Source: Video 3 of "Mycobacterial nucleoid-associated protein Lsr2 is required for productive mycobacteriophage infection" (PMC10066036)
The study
The authors use live-cell fluorescence microscopy to follow phage infection of Mycobacterium smegmatis, and test what the host nucleoid-associated protein Lsr2 does in it.

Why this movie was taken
It shows M. smegmatis lacking lsr2 (Δlsr2) given the Fionnbharth-mCherry reporter phage; a companion movie shows wild-type cells. Cells grow in a CellASIC microfluidic chamber under flowing medium. The protocol is about 1 h of plain medium, 1 h of N-QTF, a 1 h pulse of phage (10^7 p.f.u. per ml) with N-QTF, then medium with N-QTF to the end. Grey: phase contrast. Green: N-QTF, marking new mycolic acid (cell wall) synthesis. Red: two signals in one channel, SYTOX Orange-stained phage particles (small foci on cell surfaces) and mCherry made inside a cell from phage DNA (cytoplasmic). Single merged panel, 100x objective. The printed clock runs 00:00 to 24:00 (read as h:min), 121 frames, so about 12 min apart. Scale bar 5 µm. The paper does not identify the round four-lobed dark objects.

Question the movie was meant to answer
In cells without Lsr2, do phages bind, is the phage reporter expressed, and what happens to the cells afterwards?

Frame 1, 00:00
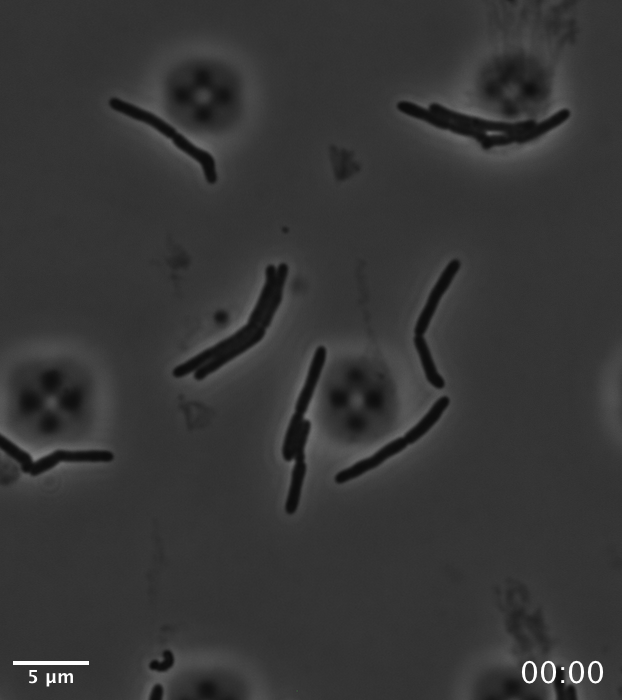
These are *Mycobacterium smegmatis* rods lacking Lsr2, a protein that in wild-type cells coats and bridges AT-rich DNA and silences many genes, often foreign ones. Mycobacteria are known to grow by inserting new envelope near their poles and to build septa at division. Their outer layer is rich in mycolic acids, which a phage must get past to deliver its DNA. N-QTF should light up where mycolyltransferases are building that layer. SYTOX Orange-stained Fionnbharth particles will report binding at the surface, and cytoplasmic mCherry will report that phage DNA has entered and is being expressed. The test is whether binding, expression and cell fate still follow one another without Lsr2.

For now the cells are in plain medium, before dye or phage, and no fluorescence is visible on or in them, which gives a clean baseline. The rods are evenly phase-dark with smooth outlines, so they look intact, with dense cytoplasm. Several lie as end-to-end pairs bent sharply at a junction, and others side by side. This fits the V-snapping known in mycobacteria, in which daughters separate abruptly but stay hinged, so these cells were probably dividing recently. A single frame cannot show that they are growing. Loss of Lsr2 has evidently not stopped them forming rods.

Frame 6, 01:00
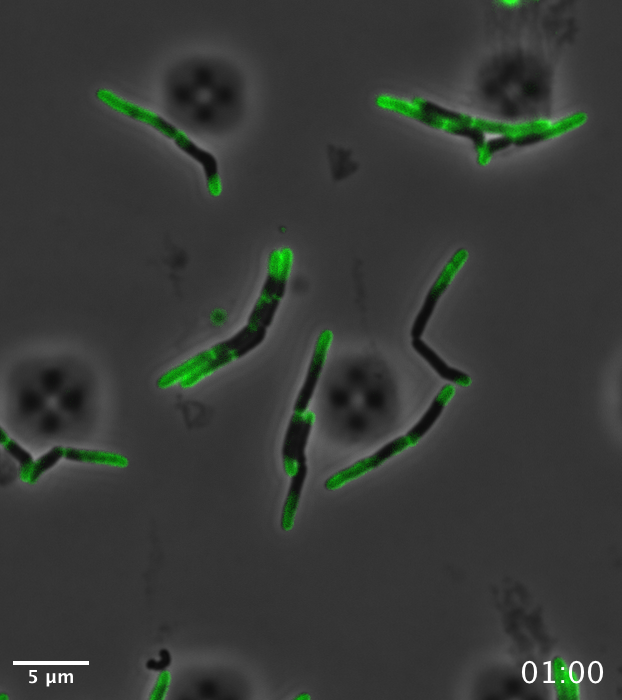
The Δlsr2 cells are growing, which the first frame could not show: in the bent pair, the longer rod extends from roughly 5 to 6.5 µm over the hour. They are also building mycolic acid envelope in the pattern known for mycobacteria. N-QTF signal is absent through 00:36, appears at 00:48 and is much brighter by 01:00. That onset reflects dye arrival, not growth starting, since the cells were already lengthening.

N-QTF marks long zones at many outer poles and narrow bands along some rods, probably septa or future division sites. The poles are unequal: in the bent pair, one outer pole has a long zone, the other a small cap, and the hinge stays dark. In other work, old poles grow faster than those newly formed by division, which would explain this.

The longest zones exceed the hour's elongation, so mycolyltransferases probably still act on somewhat older envelope, or labelled lipid spreads. No phage or mCherry signal is visible, as expected before the pulse.

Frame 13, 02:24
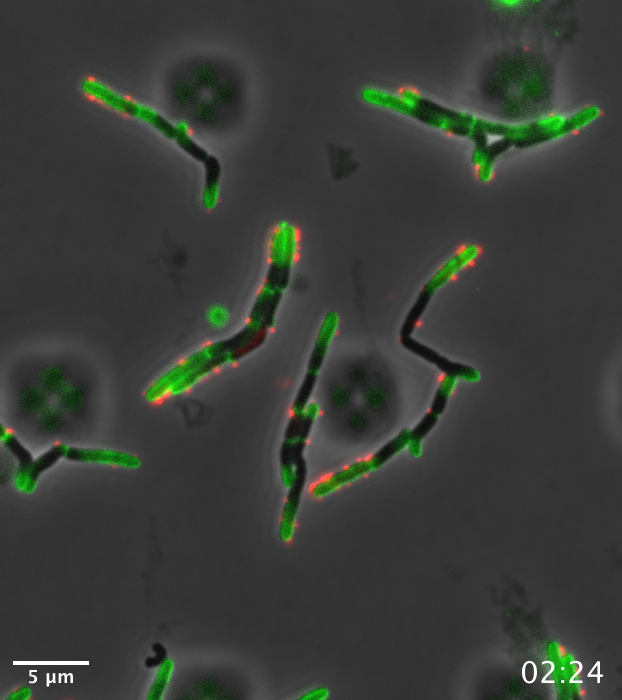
Fionnbharth is binding, mostly where the Δlsr2 cells build envelope. Foci are absent at 01:24, appear by 01:36 and then accumulate along N-QTF-rich poles and at some septa or junctions, while old, unlabelled wall, such as the bent pair's hinge, carries few. Phage receptors may be more exposed in new envelope; flow reaching protruding tips could contribute, but explains the junctional foci less well.

Loss of Lsr2 therefore does not prevent adsorption. Expression is not yet shown. The outer cell at the bend of the side-by-side bundle gains a dim, patchy interior signal by 02:24, and a central-cluster cell had a similar haze at 01:48–02:00 that then weakened. SYTOX Orange entering with phage DNA, or through a damaged envelope, is at least as likely as early mCherry: in the companion Δlsr2 movie with BPs phage, for which no reporter is described, interiors also redden within the pulse and then fade.

Binding has not yet stopped growth: the phage-studded arm of the bent pair lengthens from about 6.5 to 7.7 µm. In the neighbouring chain, an N-QTF band has become a protruding new pole, supporting the earlier septum reading. No lysis is visible.

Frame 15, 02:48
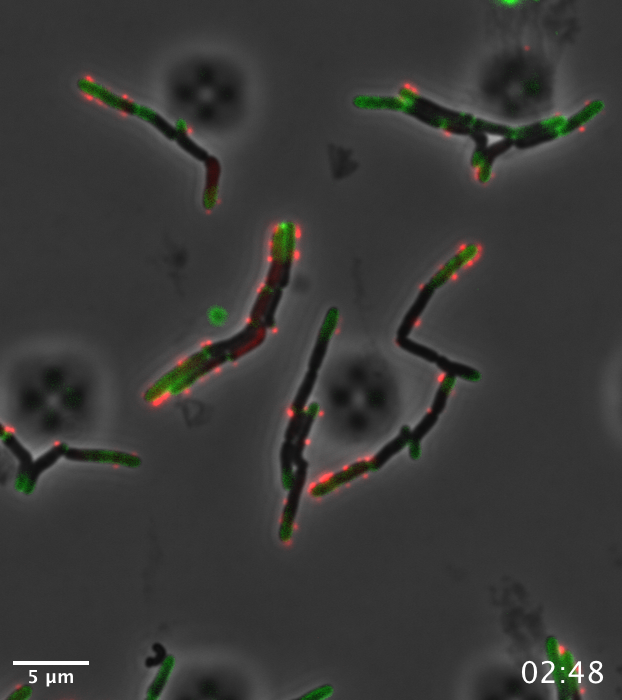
Fionnbharth infection is moving from binding to gene expression in some Δlsr2 cells. The short cell beyond the bend of the upper chain, dark through about 02:36, now has a cell-wide signal, as have several cells at the upper and lower ends of the bundle. In the upper chain the signal stops at the bend, as expected if a septum confines mCherry to the infected sister. This short cell shows few surface foci, so phage-made mCherry is likelier than SYTOX Orange leaking in, and expression begins roughly an hour after binding.

The outer cell at the bundle's bend is less convincing. Its signal has strengthened only modestly since 02:24 and stays patchy, so stain on DNA inside the cell could still account for it.

Visible binding does not predict expression: the heavily studded arm of the bent pair remains dark inside. Its particles may not have delivered DNA, or expression may be delayed; particles that have emptied their DNA could also lose their stain.

Growth continues, with several poles still advancing and no lysis visible. N-QTF dims on cells and on non-cell objects alike, so this probably reflects dye supply or imaging rather than halted envelope synthesis.

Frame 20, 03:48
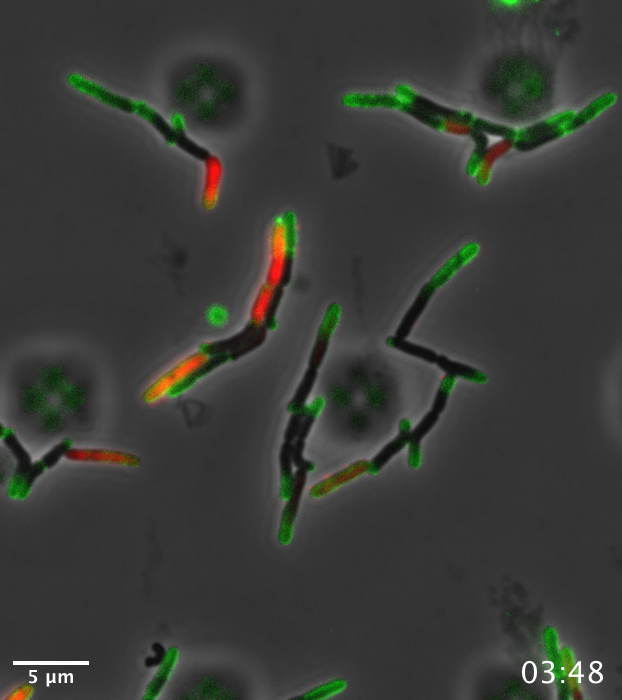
Fionnbharth reporter expression is now strong, and expressing Δlsr2 cells have largely stopped growing. mCherry rises steeply from 03:00 to 03:24 in the bundle and in the short cell of the upper chain, more slowly elsewhere. Its sharp limits at cell junctions again suggest that septa confine it. Expressing poles barely advance, whereas mCherry-negative poles of other chains gain about 0.8 µm. At the bundle's top, a negative cell overtakes its expressing neighbour, so nutrient shortage is unlikely; phage takeover of host metabolism probably arrests elongation.

The outer cell at the bundle's bend does the opposite: its patchy signal peaks at 03:00 and has almost gone by 03:48, while its body stays phase-dark and intact. mCherry in the neighbouring cells does not fade like this, and there is no sign of lysis. The early signal was therefore probably SYTOX Orange, which fades as free phage and stain leave the chamber, rather than reporter protein.

Surface foci mostly vanish by 03:36, around the pulse's end, even from the still mCherry-negative bent pair. Detachment, dye loss or bleaching could explain this, so lost foci do not prove DNA injection. N-QTF recovers on cells and objects alike, supporting the dye-or-imaging explanation.

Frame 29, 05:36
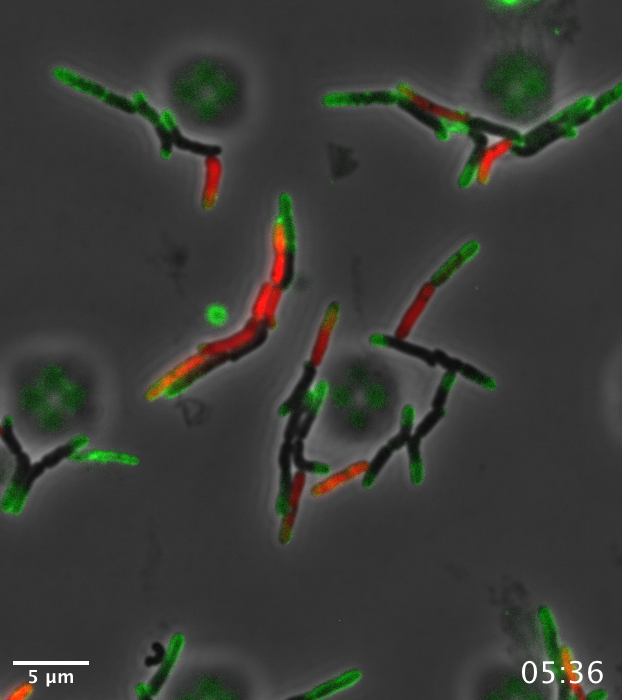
The first infected Δlsr2 cells now lyse. Between 05:24 and 05:36, the expressing end cell of the chain at the far left loses all its mCherry and collapses into a thin, mottled remnant brightly labelled by N-QTF. The short expressing cell in the upper-right cluster crumples similarly. Phage lysins have probably breached the envelope, releasing cytoplasm and letting dye reach exposed lipids, so this brightness is not new growth. Both cells were dimmer than bundle cells that remain intact, so mCherry level does not predict lysis time.

Other cells express late. The bent pair's studded arm reddens from 04:00–04:12 in its hinge-side half, and its outer half follows only faintly from about 05:00, suggesting a septum between them. Both precede visible lysis, so the original pulse probably infected them, favouring delayed expression over failed delivery. At the bundle's bend, the inner of the two parallel cells also turns positive from about 04:00 and brightens strongly, while the outer one, which carried the early transient signal, stays dark and intact.

mCherry-negative cells keep growing, some poles by about 1 µm, including beside expressing or lysed sisters; expressing poles remain stalled.

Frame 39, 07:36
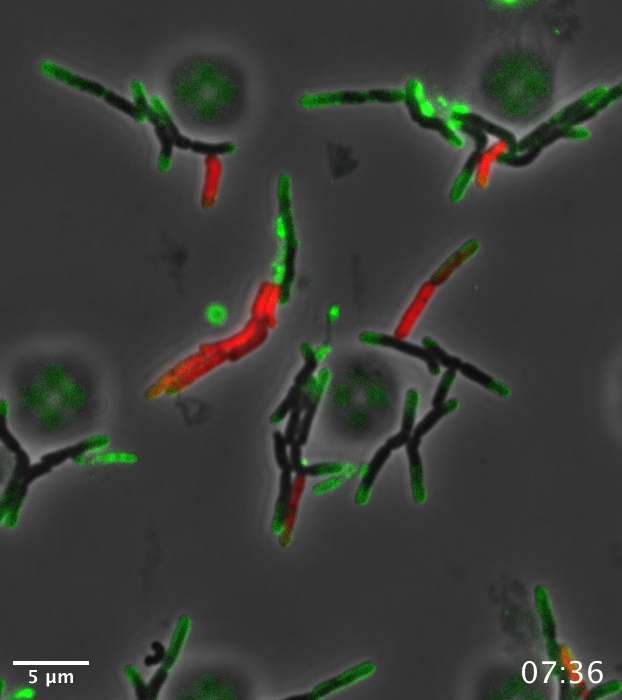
Lysis is spreading through the infected Δlsr2 cells, and each rupture is fast. The bundle's upper expressing cell is full of mCherry at 06:00 and empty by 06:12. The long expressing cell in the upper-right cluster and the tip cell of the central chain empty by 06:00, and the cell beside that chain's base by 06:36. The tip cell shrinks to a thread between two N-QTF-bright knobs. Remnants brighten as or after mCherry is lost, supporting dye access to broken envelope over new synthesis.

Expression also strengthens in slow cells. The outer cell at the bundle's bend, whose early patchy signal had faded, turns mCherry-positive from about 06:00 and is clearly so by 07:00, so that early fading was not lysis. The bent pair's outer half keeps reddening while its tip stalls. Both are probably slow infections from the pulse: the outer half began before any visible lysis, and the bend cell came on within about half an hour of it, less than the hour that separated binding from expression.

mCherry-negative cells still elongate beside remnants, some by 1–1.5 µm, so neighbours' lysis is not immediately harmful. In the upper-left chain, the pole beside an expressing sister now extends and gains N-QTF.

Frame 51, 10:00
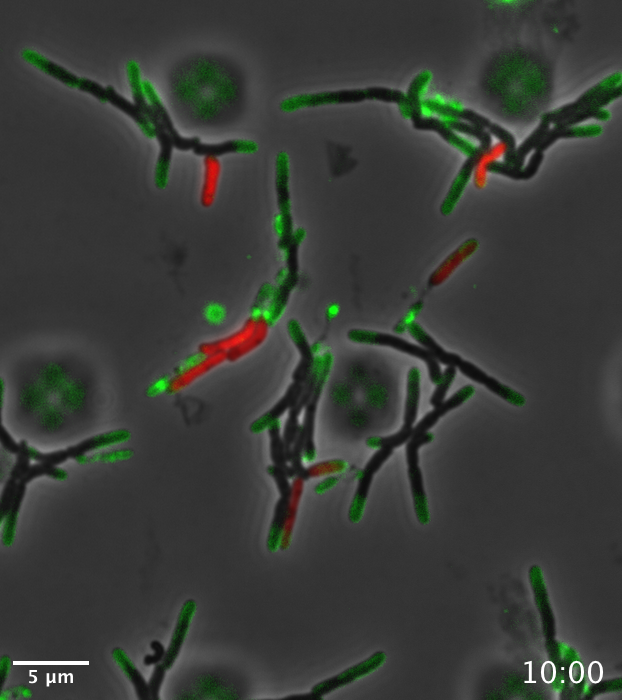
Lysis is still spreading through the infected Δlsr2 cells, at very different times. One cell at the bundle's lower end has lost its mCherry by 08:00 while its remnant is still only dimly labelled; N-QTF brightens it from 08:12, again fitting dye entry after rupture. The bundle's two top cells empty one after the other, by 08:36 and 09:00. In the bent pair, the hinge-side half empties by 08:24 and shrinks to a thread, while the outer half keeps its mCherry, strongly supporting a septum between separate compartments. The upper-left chain's short cell, bright for over six hours, remains intact, so strong expression does not bring prompt lysis.

A previously negative cell at the central chain's base becomes mCherry-positive from about 09:00, and its pole has stalled. It adjoins a cell that lysed by 06:36, so released progeny probably infected it, though very slow expression after the pulse remains possible.

Most mCherry-negative cells gain roughly 1–1.5 µm per pole, and new N-QTF-labelled side poles show that division continues.

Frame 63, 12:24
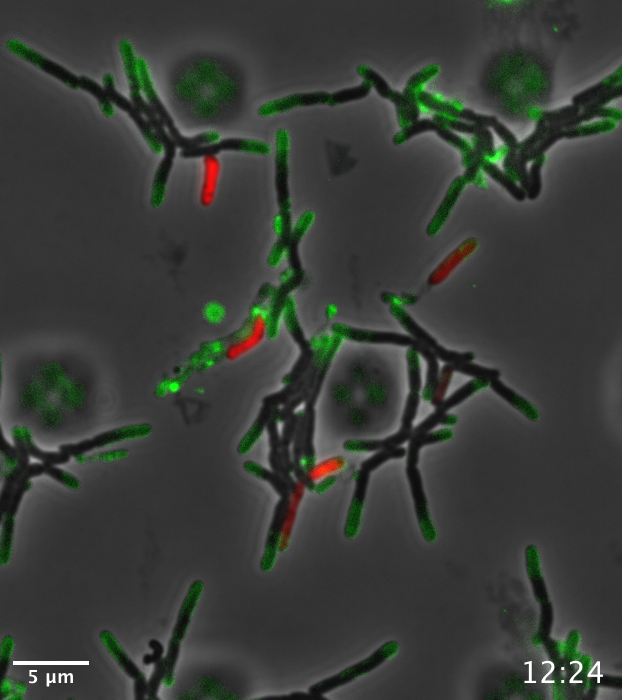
Lysis continues cell by cell among the infected Δlsr2 cells, and one bundle cell shows its steps. It is full of mCherry at 11:48; by 12:00 the mCherry is gone but the body is still phase-dark, and by 12:24 it is a pale, mottled N-QTF-labelled remnant. Soluble protein therefore escapes before the dense contents are lost, probably because the membrane is breached before the wall fails. Another bundle cell empties by 10:12, and the expressing cell in the upper-right cluster by 11:36.

A previously negative cell in the right-hand network becomes faintly mCherry-positive from about 11:12, some eight hours after the pulse. This makes reinfection by released progeny likelier, though very slow expression is not excluded. The short cell at the central chain's base brightens further without elongating; the upper-left chain's bright short cell still persists.

mCherry-negative poles gain about 1–1.5 µm. A long arm in the upper-right cluster bends sharply at a junction, consistent with V-snapping, so uninfected cells are still dividing.

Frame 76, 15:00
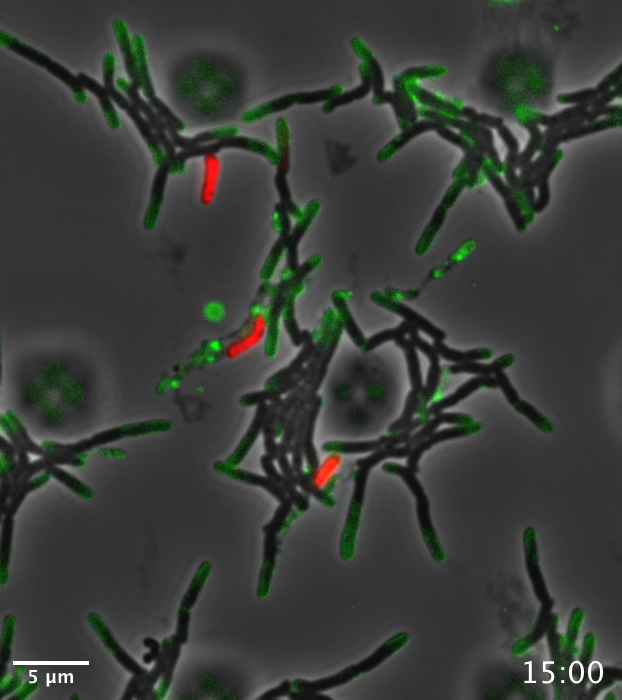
Three more infected Δlsr2 cells lyse, with very different delays. The dimmer expressing cell at the central chain's base loses its mCherry by 12:48 and becomes a mottled N-QTF-labelled remnant from 13:12, repeating the order seen earlier: protein escapes, then dye reaches the debris. The bent pair's outer half ruptures between 14:36 and 14:48 and the right-hand network's faint cell between 14:48 and 15:00. The network cell lasted almost four hours after mCherry appeared, the bent pair's half over nine, so expression does not set a fixed lysis clock.

The three brightest cells persist with little or no elongation, including the upper-left chain's short cell, which stays 3.9 µm long. Their mCherry is still climbing slowly, so long retention lets it accumulate; whether their lysis has failed, this movie cannot tell.

In the chain rising above the bundle, a previously negative cell turns faintly mCherry-positive from about 14:36, over eleven hours after the pulse, strengthening the case for reinfection.

Still, mCherry-negative cells outgrow the losses: many poles advance 1–1.8 µm. An arm atop the right-hand network, its tip lodged in the central cluster, folds at a junction gradually from 13:00 to 15:00. V-snapping takes about 10 ms in this species [PMC4999543], so growth between two fixed ends probably buckles the arm, perhaps at a recent septum.

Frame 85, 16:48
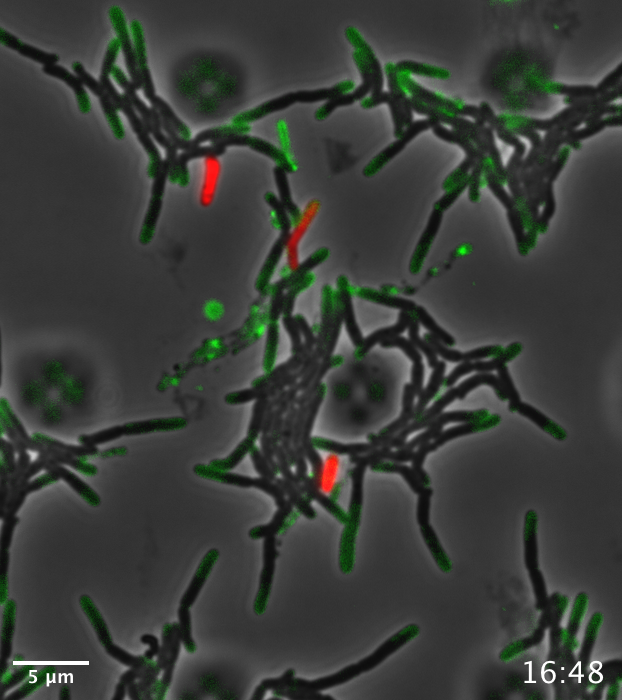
Infection is running at two tempos in the Δlsr2 cells. The bundle's bright, long-stalled cell finally ruptures between 16:00 and 16:12, about ten hours after mCherry appeared in it, losing all its mCherry before N-QTF brightens its remains by 16:48. Lysis was therefore delayed in this cell, not failed, though the cause of the delay is not visible. The other two brightest cells remain intact without elongating.

By contrast, the cell that turned faintly positive above the bundle brightens until about 16:24, then becomes an mCherry-free, N-QTF-bright remnant by 16:36, about two hours after expression was first seen. Strong mCherry accumulation is thus not needed for lysis.

Farther down that chain, a bent cell or sister pair becomes positive from 15:12 on both sides of its bend, and its outer pole stalls. Because this precedes both ruptures, any reinfection must come from earlier released progeny. Most mCherry-negative poles still gain about 1–1.4 µm, and new side poles show continued division.

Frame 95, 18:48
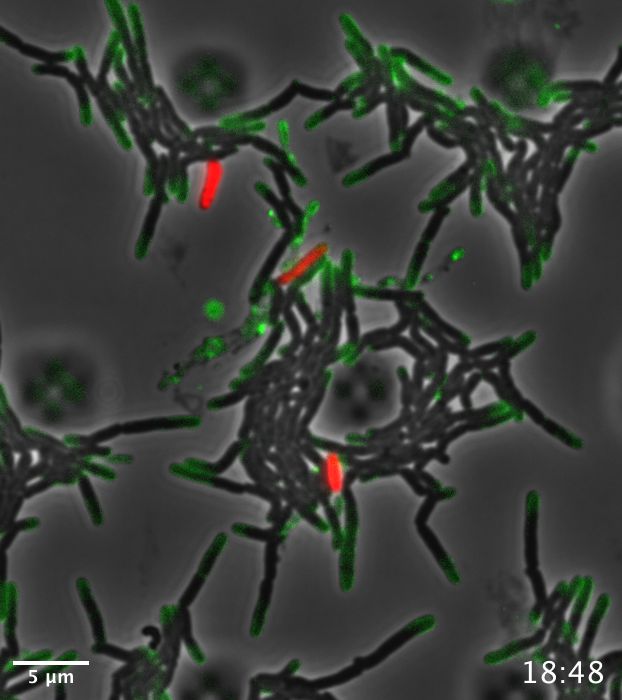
Infection now shows in one Δlsr2 cell after another down the chain above the bundle. The bent cell or pair brightens until 17:24, then loses all its mCherry by 17:36 and leaves an N-QTF-labelled remnant, a little over two hours after it first turned positive. Both sides of the bend empty within the same interval, so they were either one compartment or closely matched infections.

The rod touching its base is already faintly mCherry-positive at 17:24, before that rupture, and brightens through 18:48 while its tip barely advances. Phage from either earlier rupture nearby, the bundle cell's by 16:12 or the chain's top cell's by 16:36, could have infected it; both lie within several micrometres, and in the original pulse binding also preceded clear expression by roughly an hour. Such local, successive onsets favour reinfection over slow expression from the pulse, although the released phages are not visible.

The two brightest cells still neither elongate nor lyse. Most mCherry-negative poles gain about 1–1.6 µm, and the long arm linking the upper clusters bends sharply between 18:24 and 18:48. Another V-snap is possible, but an arm held at both ends may also buckle as it grows. Flow may carry many progeny away, limiting their spread.

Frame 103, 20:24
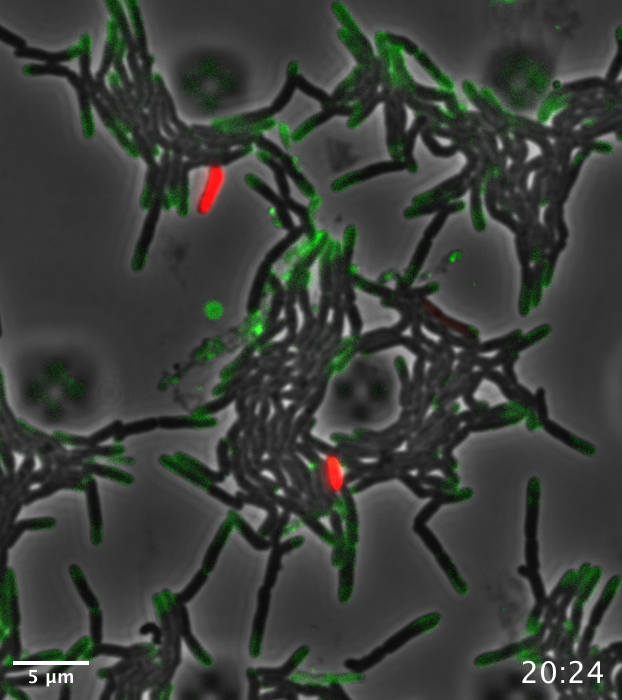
Infection in the chain above the bundle claims its next Δlsr2 cell, then expression appears farther away. The rod at the chain's base loses all its mCherry between 18:48 and 19:00, about 1.6 hours after it was first seen positive, and its mottled remains gain N-QTF through 19:36. Contiguous neighbours are still mCherry-negative more than an hour later, so touching a lysed cell does not ensure rapid infection.

Instead, a previously negative rod on the right-hand network's upper edge turns faintly positive by 20:12 and brightens by 20:24. Progeny from the 19:00 rupture, about 10 µm away, would fit the timing, but debris from an earlier lysis lies closer, so the source is uncertain.

In the lowest chain, a segment behind the outer arm turns pale between 19:48 and 20:00, is still only dimly labelled at 20:12 and becomes N-QTF-bright by 20:24. It shows no mCherry at any point beforehand, suggesting lysis with little expression or phage-independent death.

The two brightest cells remain unchanged. Most mCherry-negative poles gain about 0.8–1.8 µm, and new side poles at junctions show continued division.

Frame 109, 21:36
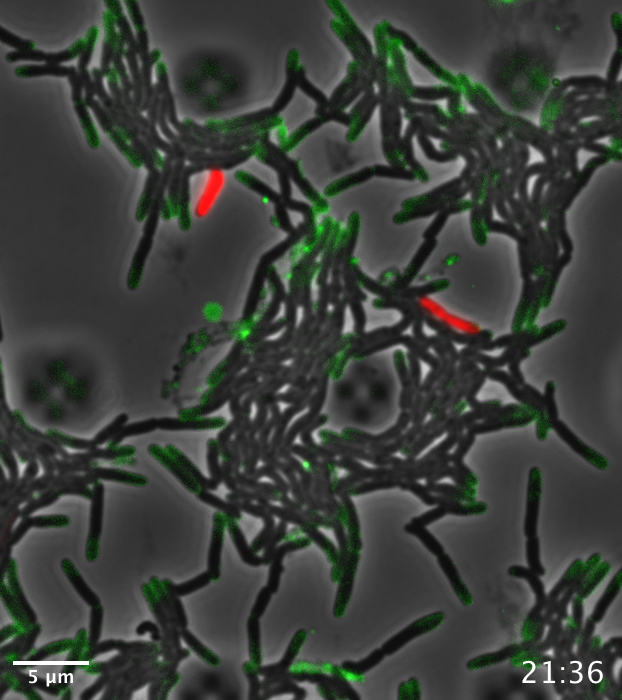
A long-stalled Δlsr2 cell finally lyses while a recently infected one reaches strong expression. The bright cell packed inside the central cluster keeps its mCherry through 21:12 and has lost it all by 21:24, leaving a pale site that its crowded neighbours begin to close over. This is the cell that turned positive at the central chain's base at about 09:00, so a probable reinfection took some twelve hours to lyse. Like the bundle cell that ruptured near 16:12, it was delayed rather than failing to lyse. Only the upper-left chain's short cell still holds out. The cluster cell's neighbours are mCherry-negative, but 12–24 minutes is too soon to judge reinfection.

The rod on the right-hand network's upper edge brightens steeply, especially after 21:00, yet hardly elongates. It approaches the old cells' brightness within about 1.4 hours, so strong mCherry need not reflect long retention; late infections clearly differ in expression.

The dead segment in the lowest chain gains N-QTF, consistent with dye entering debris. Most mCherry-negative poles gain about 0.7–1.4 µm. An arm below the central cluster bends by 21:36; a V-snap or buckling against the chain its tip touches would both fit.

